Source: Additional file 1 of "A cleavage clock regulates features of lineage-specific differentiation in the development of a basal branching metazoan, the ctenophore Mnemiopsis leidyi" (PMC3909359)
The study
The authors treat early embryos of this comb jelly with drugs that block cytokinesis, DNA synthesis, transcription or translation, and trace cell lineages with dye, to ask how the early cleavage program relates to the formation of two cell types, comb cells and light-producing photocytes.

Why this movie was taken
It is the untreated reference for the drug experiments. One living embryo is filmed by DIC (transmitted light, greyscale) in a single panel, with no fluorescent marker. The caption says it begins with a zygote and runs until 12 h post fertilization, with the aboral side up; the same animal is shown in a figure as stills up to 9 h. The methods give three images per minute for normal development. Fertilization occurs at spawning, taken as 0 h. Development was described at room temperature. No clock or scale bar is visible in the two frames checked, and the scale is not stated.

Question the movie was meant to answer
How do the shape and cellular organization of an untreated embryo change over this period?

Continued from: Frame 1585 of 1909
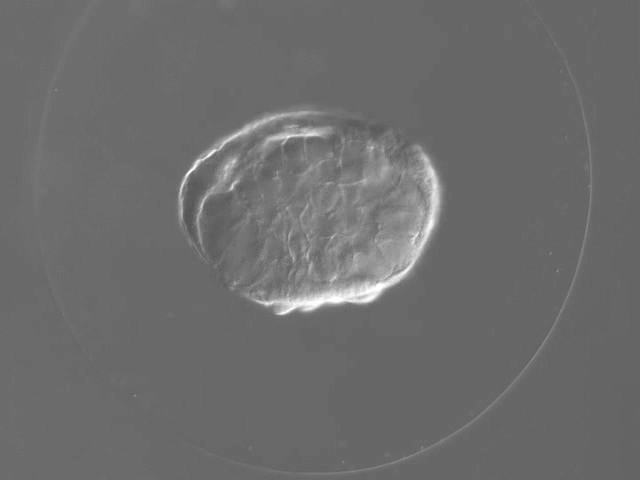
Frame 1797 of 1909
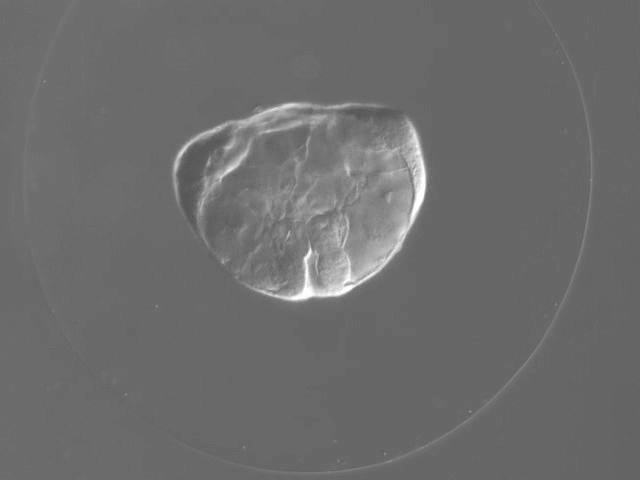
The embryo is now folding its pharynx inward, with a cleft opening from the oral side into the body. The small oral bulges flatten away within about 25 minutes at the stated rate, then a broad, wedge-shaped pit appears. Over the next 35 minutes its tip moves inward while its sides draw together, leaving a narrow slit, probably the early lumen. Finely textured tissue on both sides, sharply outlined against the smoother yolky endoderm on the right, fits pharyngeal walls of small oral cells. Apical constriction could bend this sheet and cell elongation deepen it, though neither is labelled.

This slit is stronger evidence of pharynx formation than the earlier transient notch or wavy walls, which may have been surface pleats.

Meanwhile the oval body tapers orally and gains two broad aboral shoulders. On the left a wide zone still separates ectoderm from endoderm; on the right the outer layer is thicker and granular, perhaps a site of forming organs such as comb rows. No comb plates, beating cilia or photocytes can be identified.

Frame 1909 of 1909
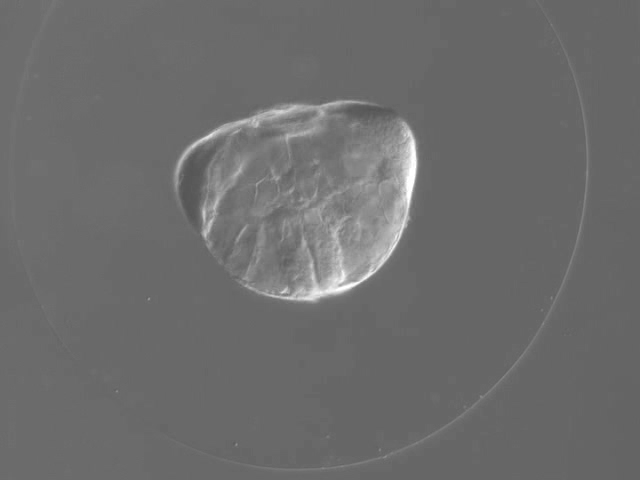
The embryo is closing its pharyngeal slit to a thin seam while the oral tissue organises around it. Within about 12 minutes at the stated rate, the wide gap at the oral margin narrows and a small peak forms there, which later flattens. The seam then leans and persists, so the walls have probably pressed together around a collapsed lumen; a move out of the slit's focal plane could look similar. From about halfway, more walls fan inward from the oral margin, especially on the left, fitting elongated pharyngeal or wedge-shaped endodermal cells.

Beyond the pharynx, polygonal cells become visible before the midpoint and remain. They are narrower than those of the earlier mosaic, so they may be its divided descendants or another layer now in focus; they do not show whether the first mosaic persisted.

Aborally, a shallow dip forms between the shoulders, perhaps where the apical organ develops, though slight rolling could shift this outline. The movie ends with a compact, layered body, but no comb plates, beating cilia or photocytes can be identified. Another untreated embryo in this study, filmed at around 10-12 h, has beating comb plates on both flanks, so this one has probably stopped short of that stage or its rows lie out of focus. It documents normal morphogenesis without showing either fate directly.

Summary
The embryo divides a yolky zygote by unipolar furrows, makes small aboral micromeres, then spreads and folds the resulting sheets into a layered body. Times are from the movie's start at three frames per minute, excluding an unknown break around 58 min; they are not hours after fertilization.

First cleavage ran from about 13 to 28 min and second cleavage from about 37 to 52 min, a rhythm of roughly 24 min. The round already under way after the break, finished on one side by 63 min, was probably third cleavage, leaving two rows of E-M-M-E macromeres. Between rounds, rounded blastomeres pressed together, probably through changing cortical tension and adhesion. First micromeres probably formed from about 81 min, and macromeres budded again near 120-126 min. By 166 min, the two inner macromeres in view had instead divided into large daughters. From about 3.5 to 4.8 h, micromeres probably spread over the macromeres by epiboly. The long, bent embryo shortened into a smooth oval by about 6 h. Polygonal, probably endodermal, cells appeared by 7.5 h, and an oral cleft, probably the pharynx, deepened by 10 h, then closed to a seam by 10.6 h.

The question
The movie answers the question partly. It clearly shows the overall change in shape: a single cell (frame 1), a cluster of large blastomeres (217), small cells among large ones (497), a coated, bent embryo (865), and a compact, layered body with a probable pharynx (1797, 1909). It also shows equal cleavage giving way to unequal cleavage (217-297); a change of focus soon afterwards shows eight macromeres in two rows, with smaller cells above (317-321).

The cellular organization is less complete. Overlap and focus changes prevent micromere counts, E and M identities rest only on position, internalised cells cannot be tracked, and germ-layer names rest on position and texture. No comb plates, beating cilia or photocytes can be identified, although another untreated embryo in the study has beating combs at around 10-12 h. The movie therefore supplies a morphological reference, not evidence of either fate.

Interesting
1. Micromeres lead macromeres in successive division rounds, by about 5 min in the first (frames 345-361), 4 min around 465-477 and 7 min around 529-549. Their cell cycles may be drifting apart, perhaps because yolk or nucleus-to-cytoplasm ratio slows macromeres. Fairly sure of the order, less of the exact lags, since focus can mimic rounding. Live histone imaging in several planes would time each lineage's mitoses.

2. Pleated membrane preceded some macromere cuts, and ruffles with a tuft formed at the outer ends of two, then flattened (473-533). Furrows may add more membrane than they need. Moderately sure of the sequence, though one pleat faded without a cut (561); unsure of the cause. A membrane marker with a myosin reporter, and partial inhibition of membrane trafficking, would test it.

3. The two sides look different late on: a wide clear zone on one, thick granular tissue on the other (1797, 1909). This could mean uneven organ formation, but the study's 10-12 h control also looks unequal while bearing combs on both flanks, so an oblique view is likely. Low confidence; three-dimensional imaging of several embryos, with ciliary staining, would decide.

